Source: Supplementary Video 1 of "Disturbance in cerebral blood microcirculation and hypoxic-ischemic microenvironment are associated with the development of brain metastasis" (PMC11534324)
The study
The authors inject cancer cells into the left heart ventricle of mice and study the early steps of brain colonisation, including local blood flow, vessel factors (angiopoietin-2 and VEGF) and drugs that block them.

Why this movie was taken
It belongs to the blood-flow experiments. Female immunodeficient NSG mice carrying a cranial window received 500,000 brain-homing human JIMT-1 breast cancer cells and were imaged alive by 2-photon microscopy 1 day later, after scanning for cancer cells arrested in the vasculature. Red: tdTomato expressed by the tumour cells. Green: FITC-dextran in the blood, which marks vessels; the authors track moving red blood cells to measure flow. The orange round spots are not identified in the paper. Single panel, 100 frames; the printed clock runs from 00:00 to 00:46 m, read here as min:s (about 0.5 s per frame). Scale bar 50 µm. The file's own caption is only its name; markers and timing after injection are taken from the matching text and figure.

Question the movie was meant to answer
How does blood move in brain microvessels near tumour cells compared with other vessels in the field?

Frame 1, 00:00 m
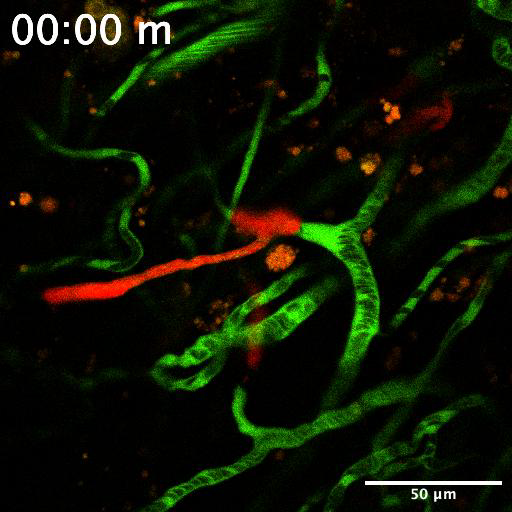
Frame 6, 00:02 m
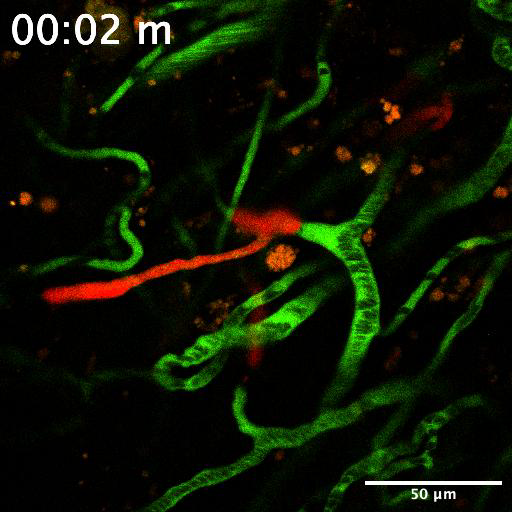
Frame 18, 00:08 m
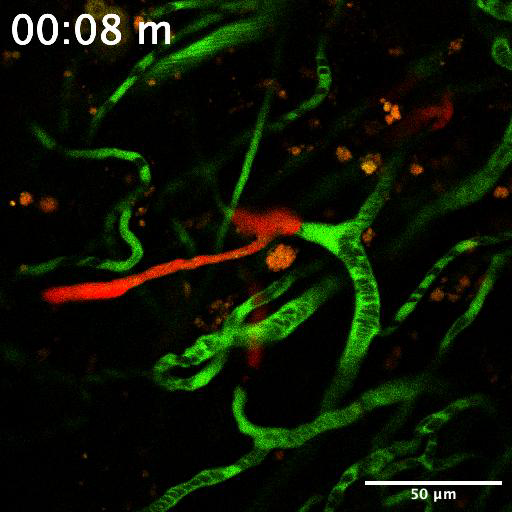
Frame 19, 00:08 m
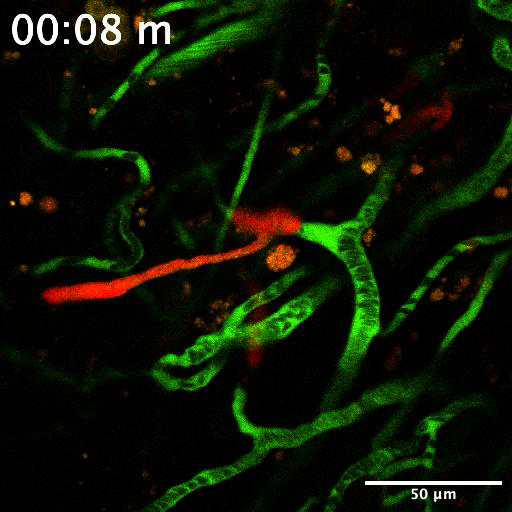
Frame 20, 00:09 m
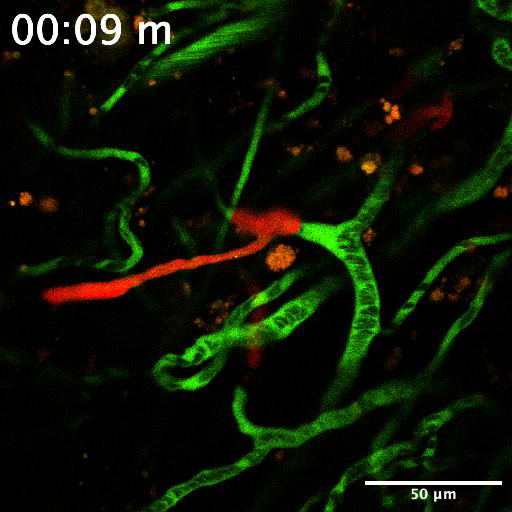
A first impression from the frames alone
Dark gap holding small fixed tdTomato specks separates a blind plasma column from the tumour cell presumed to block it. Seen: the dextran column in the hooked stub ends abruptly. Beyond it, in line with the deeper tdTomato strand, lies a stretch without dextran that holds one or two tiny tdTomato specks. They keep their place in all the views I can compare. The main plug differs, because plasma there reaches directly to the tumour cell. Known: intravascular tumour cells can shed cytoplasmic fragments, and platelet-fibrin clots can form around arrested cells; a clot would exclude dextran. Inference: the block may be more than the cell body. Shed fragments, a thin tumour tether, a small unlabelled clot or a collapsed capillary could each fill the gap. Immobile specks suggest no flow there. A lumen that simply dips out of focus, with part of the tumour cell just grazing the plane, remains possible.

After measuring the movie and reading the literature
Tiny tumour specks beside a blocked brain capillary
One day after cancer cells reached a mouse brain, one capillary branch filled with motionless plasma stops about 9 micrometres short of the tumour cell thought to block it, and a motionless tumour-coloured speck about 2 micrometres wide sits in the dark space, though a single optical slice cannot show what fills that space.

The decisive tests (z-stack, endothelial, platelet or fibrin labels, spectral check, later imaging) cannot be run on this movie, so the cause stays open. This is one site in one movie. Of six tumour ends profiled, one shows the speck and gap, one clearly meets plasma, one ends without dextran beyond it, and three are unclear.

What is seen holds. A hooked branch of a flowing vessel ends blindly below a dim tumour strand. In the dark stretch sits a tiny red object that stays within 0.3 pixel for 46 s and is far above empty background in every frame. It is a doublet about 1.3 µm between peaks. Its green-to-red ratio, about 0.12, matches tumour signal and not the orange spots: the median of 78 isolated spots is 0.55. The gap is about 9 µm; the specks lie near the plasma tip, and about 4 µm on the tumour side looks empty.

The branch is still: pixel variation over time is 0.05-0.07 along the stub and 0.27-0.34 in the parent vessel, where red cells pass. The main plug differs as the first reader said: plasma meets tumour signal without a dark stretch.

What fills the gap is untested. I first preferred a lumen sliding out of focus. A control counts against that: the stub's dextran ends over 2.6 µm, more sharply than in five of five usable flowing vessels that fade from view, 4.0-11.4 µm. A steep dive remains possible, and background clipping would hide a faint tumour bridge. I now favour, at about 40%, a thin process or tip of the arrested cell reaching the end of the plasma column. A detached fragment is about 25%, an unlabelled clot, endothelial plug or closed lumen as the main filling about 25%, an autofluorescent spot about 5%, a diving lumen with unrelated tumour signal about 5%. Immobility of the specks adds little, since the neighbouring plasma is already still.

The source paper reports the core: tumour cells occlude microvessels and red-cell flow falls to near zero on both sides, with clotting beside an occluding cell in fixed tissue. Its Fig. 1F also shows how a 3D rendering can cut a branch short of a tumour cell. I found no description of these specks. Endothelial plugs, constriction and released blebs around arrested breast cancer cells in mouse brain are published, as is shedding of fragments this size in vitro. What remains is one live, unexplained example of a known kind of event.

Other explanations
1. Detached tumour fragment or bleb in the lumen, about 25%. For: colour, small size, no visible bridge, static plasma, the only isolated speck of its kind outside tumour signal among 78 spots. Arrested breast cancer cells are published to bleb and release vesicles. Against: seen at 1 of 6 tumour ends; no shedding seen in 46 s; separation in depth unknown.

2. Unlabelled plug or closed lumen (clot, endothelial plug, constriction) as the main filling of the gap, about 25%; it can coexist with 1. For: sharp dextran end, narrowing tip, clotting beside an occluding cell in the paper's fixed tissue, published endothelial plugs and constriction from 24-48 h. Against: no label. Untested.

3. Autofluorescent spot in tissue, about 5%. Against: ratio 0.12 against a median of 0.55. Not excluded spectrally.

4. Steeply diving lumen with unrelated tumour signal, about 5%.

5. Compression or noise: excluded for the specks, not excluded for the blackness of the gap.

Immobility is not independent evidence of blockage: the adjoining plasma is already still, and a speck stuck to the wall or outside the vessel would not move either.

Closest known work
Nearest: PMC6699134 (opened, passages read). tdTomato 4T1 breast cancer cells in mouse brain capillaries: after 24-48 h, vasoconstriction and endothelial plugs upstream and downstream of arrested cells, all branches closed at branch points; blebbing in 11 of 14 transmigrations with release of oncosome-like vesicles. Same: arrested breast cancer cell, closed branch, small tumour-coloured bodies. Differs: labelled endothelium, z-stacks, other cell line, blebbing tied mainly to diapedesis around days 4-5. What is left as new: only a live day-1 example of a tumour-coloured speck between a static plasma column and the presumed blocking cell, n = 1, with its cause untested.

PMC12376581 (opened, passages read): tumour cells shed nucleus-free fragments of 1.17-11.32 µm at capillary-sized bifurcations. Differs: microfluidic, within seconds, no brain. It cites in vivo shedding (Headley 2016, PMC4892380; opening failed, a check, not read).

PMC11534324 (source, opened): occlusion, stasis, histological clotting; no such specks described.

PMC8804893 (opened, passages read): melanoma arrest in brain microvessels; no comparable gap or fragments in those passages.

PMC7671188 (title and abstract only): endothelial uptake of microemboli in rat brain.

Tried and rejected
Drift and noise as sources of the specks: rejected. Autofluorescent spot: disfavoured. Single-pixel colour (0.22) was replaced by integrated colour because video colour is subsampled. Gentle focus exit as the whole explanation of the gap: I favoured it at first, partly because the tip (7 px) is softer than the stub's side walls (about 2.5-3 px); the flowing-vessel control went against it. Seven flowing vessels were not all usable: 2 of 7 paths (upper, Y-branch) ran onto other bright signal and were discarded, leaving 5. They were chosen by eye and differ in width. Co-fluctuation of speck with strand (r 0.37), stub tip (0.23) and main plug (0.32) does not discriminate. Main-plug plasma and thin upright vessel boxes in a check, main-plug boxes in a check, and long-tail and stem-tail boxes in checks missed their targets and are not used. Against a special role of this site: the left tip of the long tail also ends without dextran beyond it.

